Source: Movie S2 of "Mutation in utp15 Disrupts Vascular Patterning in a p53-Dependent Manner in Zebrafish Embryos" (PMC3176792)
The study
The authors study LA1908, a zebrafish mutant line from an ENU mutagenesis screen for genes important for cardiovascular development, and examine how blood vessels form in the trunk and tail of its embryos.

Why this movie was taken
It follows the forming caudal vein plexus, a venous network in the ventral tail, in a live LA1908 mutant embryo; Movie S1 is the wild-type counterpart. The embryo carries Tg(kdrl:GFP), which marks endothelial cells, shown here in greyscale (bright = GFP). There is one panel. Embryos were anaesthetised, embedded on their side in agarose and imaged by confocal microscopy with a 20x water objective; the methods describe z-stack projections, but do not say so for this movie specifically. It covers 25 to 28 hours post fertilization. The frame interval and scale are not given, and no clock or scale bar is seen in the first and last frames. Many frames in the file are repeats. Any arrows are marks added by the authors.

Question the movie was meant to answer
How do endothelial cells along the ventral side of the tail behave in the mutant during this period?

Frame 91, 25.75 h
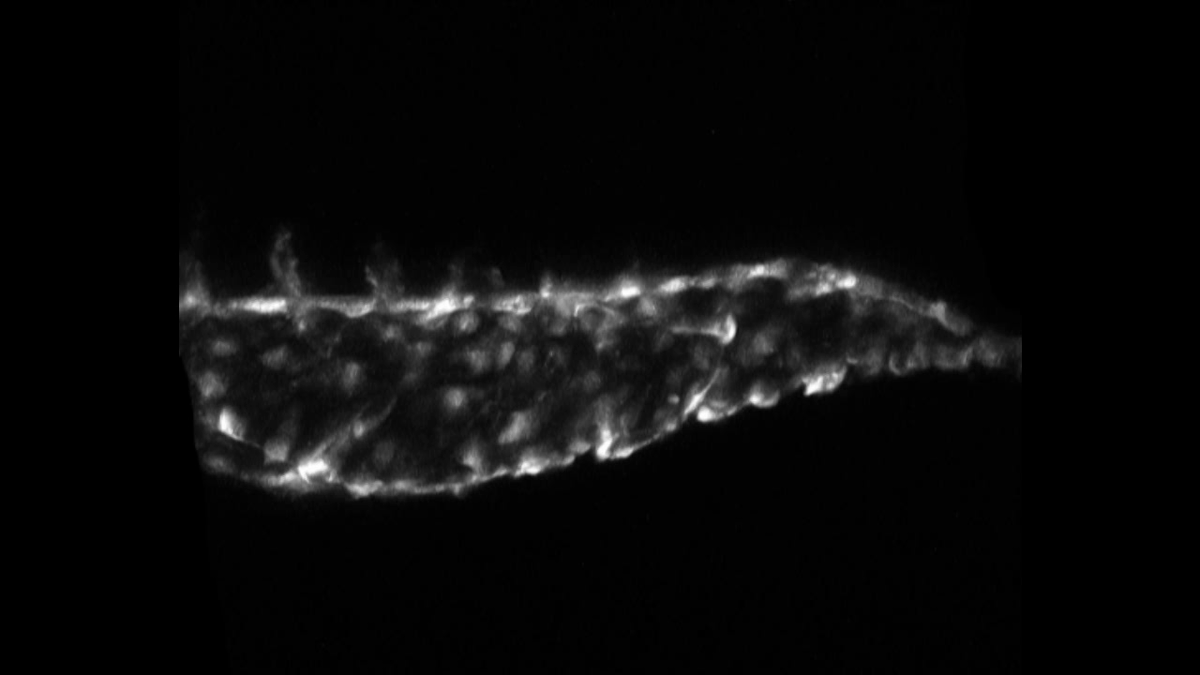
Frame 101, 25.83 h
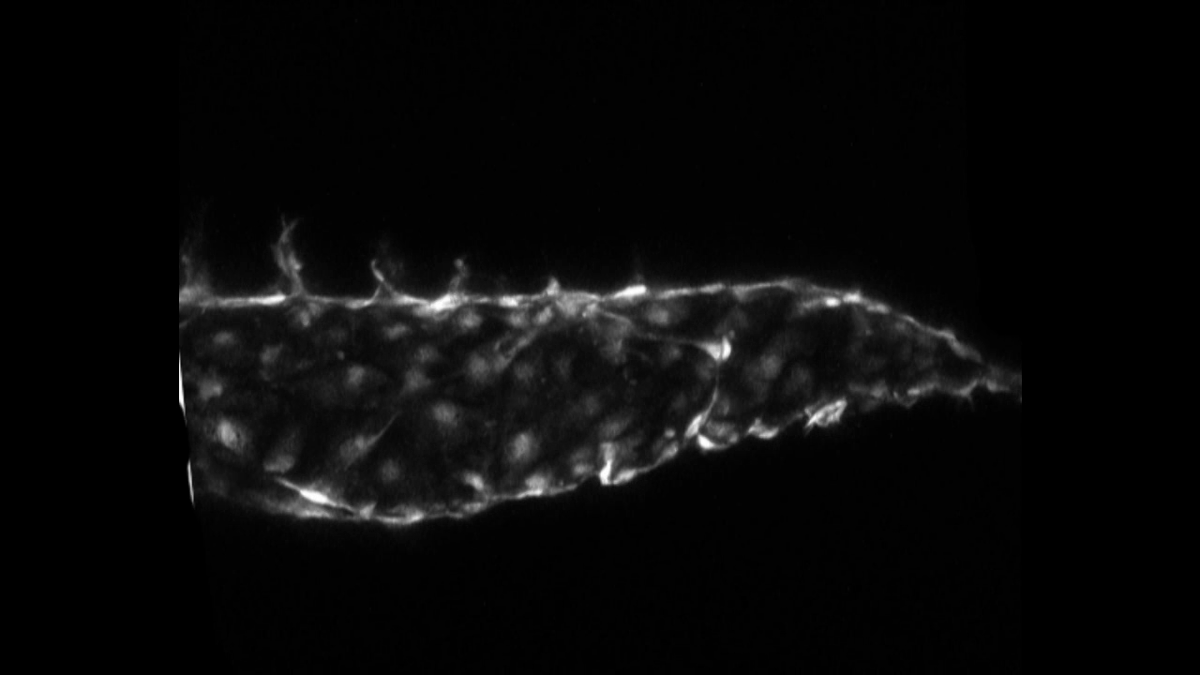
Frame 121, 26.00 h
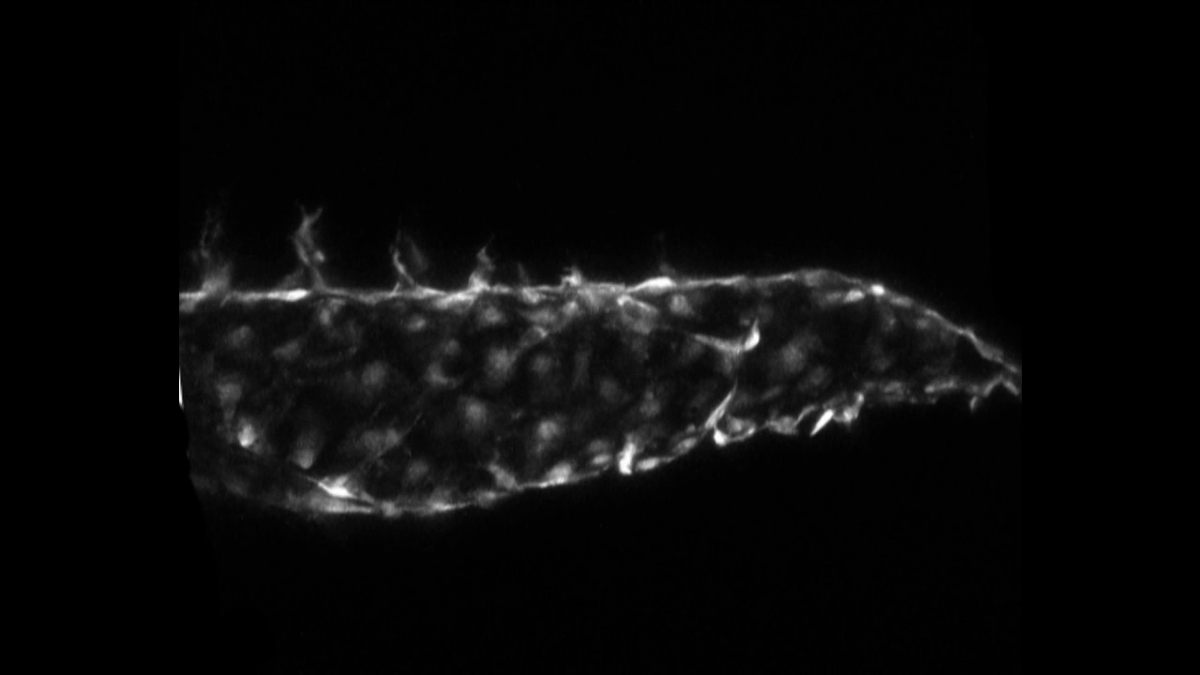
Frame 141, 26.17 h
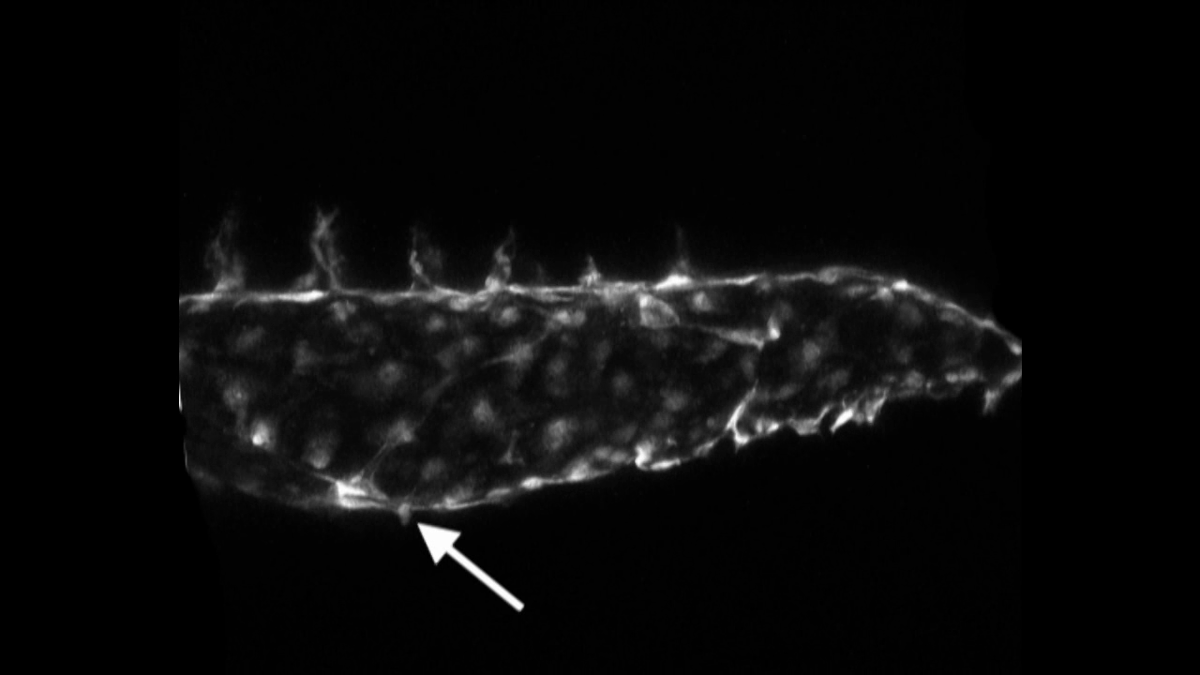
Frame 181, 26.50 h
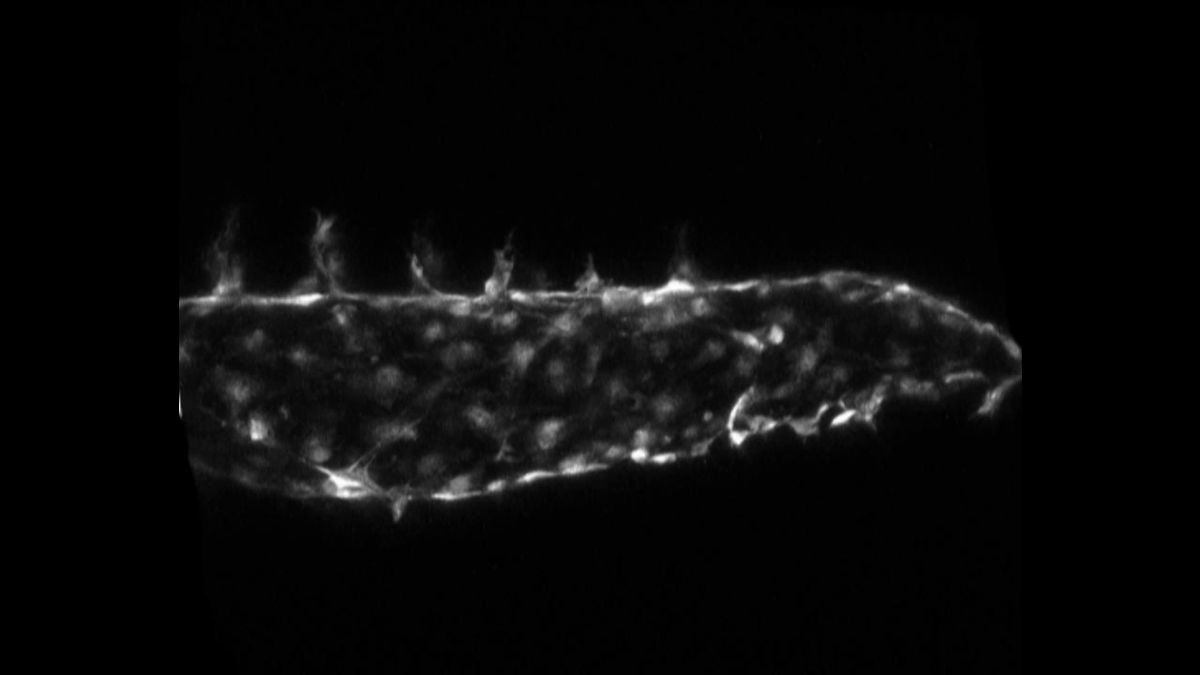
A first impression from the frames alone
An outlined cell hangs from the dorsal endothelium, seems to round up and ends as one of a touching pair of rings. Seen: an arc-shaped or kite-shaped GFP outline hangs under the dorsal line at 25.75-26.20 h and looks like a rounded cup at 26.67 h. A cell body there tilts tailward at 27.50 h, is an oval ring below the dorsal line by 27.75 h, and is a round ring touching a second small ring at 28.00 h. Relative to the sixth sprout it shifts tailward by roughly one intersegmental spacing while the bright inner cell shifts much less, so whole-tail drift does not explain it. Inference: a cell may be leaving the wall and rounding up, as in endothelial-to-haematopoietic transition, blood-lineage release, a cell preparing to die, or cell exchange between artery and vein. Established: endothelial-to-haematopoietic transition involves endothelial cells bending and rounding out of the aortic floor, but is usually described somewhat later, so this reading is speculative.

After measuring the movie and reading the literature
Two vessel cells meet along a thinning strand
In one mutant zebrafish tail, a vessel-lining cell that probably began under the upper wall slides along a thinning strand, rounds up and ends against the strand's other cell, but a second strand in the same tail shortens without its cells rounding.

The first reader saw an outlined cell hang under the dorsal wall of a utp15 mutant tail, move tailward and end as a ring touching a second ring. I find the motion real, the cell's identity likely, and the blood-cell reading possible but not favoured. It was counted once, in one embryo.

Limits first. The early kite and late ring cannot be joined with certainty: at frame 171 the cell is a diffuse patch and at 231-271 it overlaps a fixed wall blob. No marker shows lumen, blood fate or death, and depth is lost. A continuity test could show that the strand discussed below thins (77 to 27-41 grey levels) but not that it breaks; it also failed to pick out a second strand that is plain to the eye.

What is seen: among 27 distinct images, measured from the sixth sprout, the cell goes from 27 px headward to 81 px tailward, while its bright partner stays at about 90-110 px. Their distance falls from 128 to 30 px. The neighbouring wall blob moves 10 px, so drift is excluded. Even the unambiguous last stretch, 311-361, covers about 57 px. The outline passes from kite to cup to ring.

What came before was missed: at frames 51-91 a Y-shaped cord joins the cell's site, its partner and the ventral wall, then thins to threads. The two cells meet along that strand and remain tied by a thread. The best reading is a regressing endothelial bridge. Such bridges, thinning and breaking within an hour or two, are known in this plexus, and vessels elsewhere regress by cell retraction without death.

Counts restrain the claim. A second strand in the same tail shortens too, but its cells stay spindle-shaped, so rounding follows in 1 of 2 strands. Other dark-centred rings appear elsewhere in the tail. In the wild type the one ring-like outline becomes a plexus hole. The source's section labels artery and vein separately in this mutant, so that the strand crosses one wide lumen is inference.

Blood-cell emergence shares the cup, but was imaged from 48 hours and bends toward the sub-aortic space. Death lacks fragmentation, and the authors found no excess of dying endothelial cells in trunk and tail. The paper uses the movie only for retracting ventral sprouts. What remains new is small: two strand cells ending rounded together, once.

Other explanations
1. Endothelial-to-haematopoietic transition or blood-cell release, 15%. For: cup then ring, kdrl:GFP, tail blood region, cmyb like wild type at 20 somites. Against: published cups were imaged from 48 hpf and bend toward the sub-aortic space; here the cell slides lengthwise and stays tethered; grl is reduced. Untested: no blood marker.
2. Early kite and late ring are different cells, or only focal change within the wall, 20%. For: frames 171 and 231-271. Against: persistent A-B process, ordered path, and 57 px of unambiguous motion at 311-361.
3. Cell preparing to die, 8%. For: p53-activated mutant, rounding. Against: no fragmentation, B stays bright (113-213 grey levels), apoptotic endothelial cells in trunk and tail not different from siblings. Untested: no death marker.
4. Artery-to-vein exchange: cannot be tested in this view (within the remaining 2%).
5. Drift: rejected.

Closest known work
Nearest: PMC10706262 (opened, passages): transluminal pillars and endothelial bridges in the zebrafish caudal vein plexus, bridges thin and break within an hour or two. Same vessel and kind of strand. What is left as new: one instance in which two cells of such a strand come together and end rounded; absent from the passages read.
PMC4401640 (opened, passages): vessel regression by endothelial retraction and migration, mostly without death; there cells integrate into neighbouring vessels.
PMC6105311 (opened, passages): endothelial-to-haematopoietic transition, cup stage, aortic floor, imaged 48-72 hpf; differs in stage and direction.
Abstracts only: PMC4401649, PMC3795766, PMC8318303 (pruning); PMC8175082 (pillars in ccm2 mosaics); PMC8564058 (sac-like plexus).

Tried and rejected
Whole-tail drift. Repeated-frame artefact. Depth-band kymograph: too crowded to prove A's path through 171-271. Dorsal-gap measure: fell on the cell itself, not used. Path-continuity test for a break: insensitive, break not established. Second strand as a repeat: shortens but does not round. Wild-type ring as a repeat: becomes a plexus hole and moves about 35 px relative to a sprout, by eye. Other dark-centred rings in the mutant at 271-361 were seen but not tracked; rings are therefore not unique to this event. Literature searches for early tail blood emergence and shed endothelial cells gave no closer match.

